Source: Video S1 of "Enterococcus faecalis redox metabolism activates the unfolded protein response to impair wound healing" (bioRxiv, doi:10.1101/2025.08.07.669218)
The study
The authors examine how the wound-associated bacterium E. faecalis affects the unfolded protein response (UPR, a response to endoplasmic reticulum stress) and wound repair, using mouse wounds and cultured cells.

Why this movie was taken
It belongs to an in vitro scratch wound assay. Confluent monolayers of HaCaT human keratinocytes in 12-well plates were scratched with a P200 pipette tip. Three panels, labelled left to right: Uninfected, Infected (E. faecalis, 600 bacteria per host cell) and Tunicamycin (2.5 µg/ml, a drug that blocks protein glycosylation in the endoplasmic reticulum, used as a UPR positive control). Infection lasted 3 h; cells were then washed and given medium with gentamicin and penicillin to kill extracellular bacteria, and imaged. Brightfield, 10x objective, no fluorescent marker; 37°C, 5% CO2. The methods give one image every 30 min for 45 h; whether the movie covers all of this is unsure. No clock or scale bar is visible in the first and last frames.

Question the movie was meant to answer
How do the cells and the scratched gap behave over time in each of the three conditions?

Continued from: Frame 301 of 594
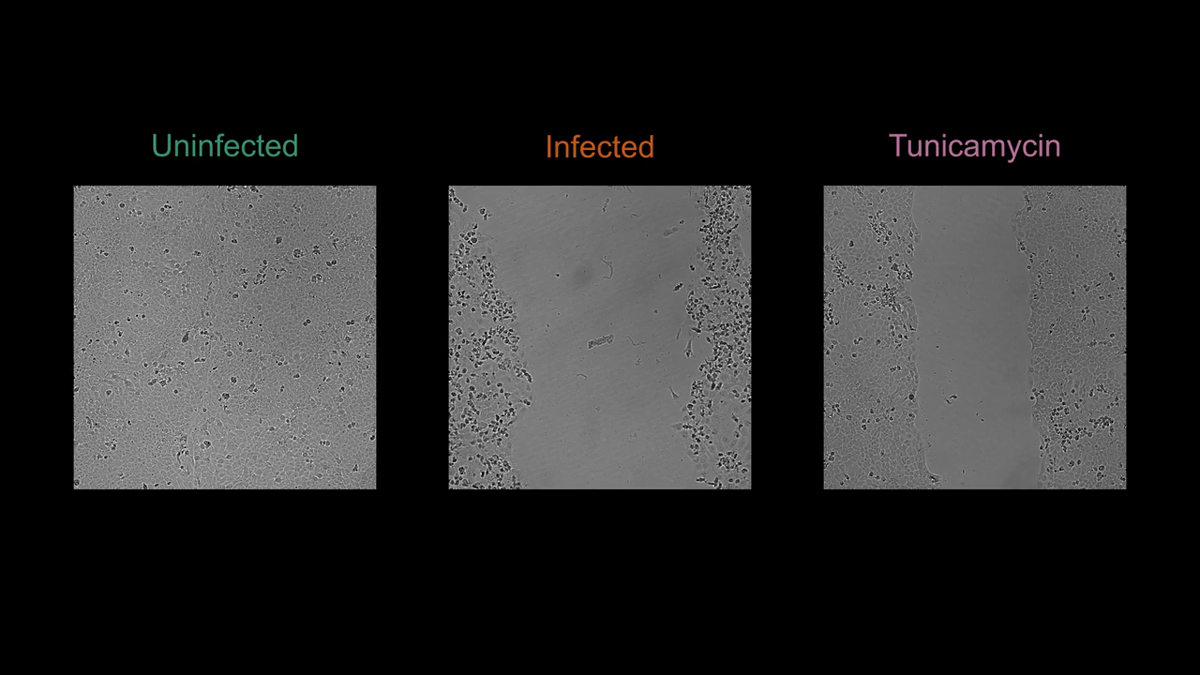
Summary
HaCaT keratinocytes normally close a scratch as a joined sheet: border cells crawl, pull followers through their junctions, and division adds cells behind. Uninfected cells did this after a lag. They crept until about frame 66, then advanced first from the denser margin (about a sixth closed by 108) and later from both (about two fifths by 150, nearly two thirds by 192). The fronts first touched by about 231, were nearly sealed by 276 and continuous by 301.

Infected cells contracted in patches and separated between frames 1 and 25. Both margins retreated, leaving the gap about a third wider by 150; widening then stopped. Flat cells persisted among the dark ones, and from about 171 a few crawled singly ahead of one margin, but no sheet was rebuilt. Tunicamycin-treated cells stayed cohesive, gained under a tenth of their gap, and from about 192 to 289 gathered clusters of dark, contracted cells, probably dying. The movie holds its last image from frame 289. There is no clock, but it shows 49 distinct images, each held for six frames; at 30 min per image this is 24 h, not 45 h. Infected contraction then took about 2 h and first uninfected contact came at about 19 h.

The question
Uninfected keratinocytes close the gap completely, whereas infected and tunicamycin-treated cells leave it open, in different ways. Infected cells lose their sheet and retreat; drug-treated cells keep their sheet but barely advance. The movie answers the behavioural question clearly for these fields: compare frames 1, 147, 231 and 291 for the gaps, and 1, 25 and 63 for the infected collapse. It answers the cause only partly. It shows one field per condition, and the rates vary: in a companion movie an uninfected, solvent-treated gap is still open at 24 h, and in another an infected sheet contracts less. The infected gap started wider, although its retreat does not depend on width. Brightfield cannot show UPR activity, and the unlike phenotypes mean shared failure is not evidence of a shared mechanism.

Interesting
1. Infected cells collapse far behind the wound, hours after the bacteria were washed off, yet many remain attached and a few later crawl. I am confident of the collapse, not its cause. Hydrogen peroxide is a candidate: E. faecalis drives oral keratinocytes into apoptosis that catalase prevents [PMC12838318]. In the companion movies, sheets infected with a mutant lacking extracellular electron transport, or given catalase, stay joined and advance. HaCaT cells at a lower dose stay unharmed before 4 h [PMC9017951], so dose and delay may matter. Test E-cadherin staining, viability dyes and caspase activity, with catalase, protease (*gelE*) mutants and lower doses.

2. Tunicamycin stops advance long before contracted clusters appear, within sheets that otherwise stay cobblestoned. Migration may fail before survival does. Keratinocyte β4 integrin needs N-glycans for lamellipodia and motility [PMC3206902], and tunicamycin weakens keratinocyte desmosomes [PMC6259015], so apparent cohesion may hide weaker junctions. Dark bodies are about as numerous over the uninfected sheet; only the clustering is distinctive. I am fairly sure of the order, less of death. Combine a CHOP or spliced-XBP1 reporter with a death dye, and stain surface β1 and β4 integrin.

3. Rounded bodies on the uninfected sheet stay fairly steady, around 20 in the field, until about frame 192, then rise nearly fourfold as the gap shuts. Division therefore accompanies the advance rather than bursting before it, and the late rise may reflect crowding that extrudes cells, death, or more mitosis. I am fairly sure of the timing, unsure of the mix. Label nuclei with H2B, add a death dye, and block division with mitomycin C.

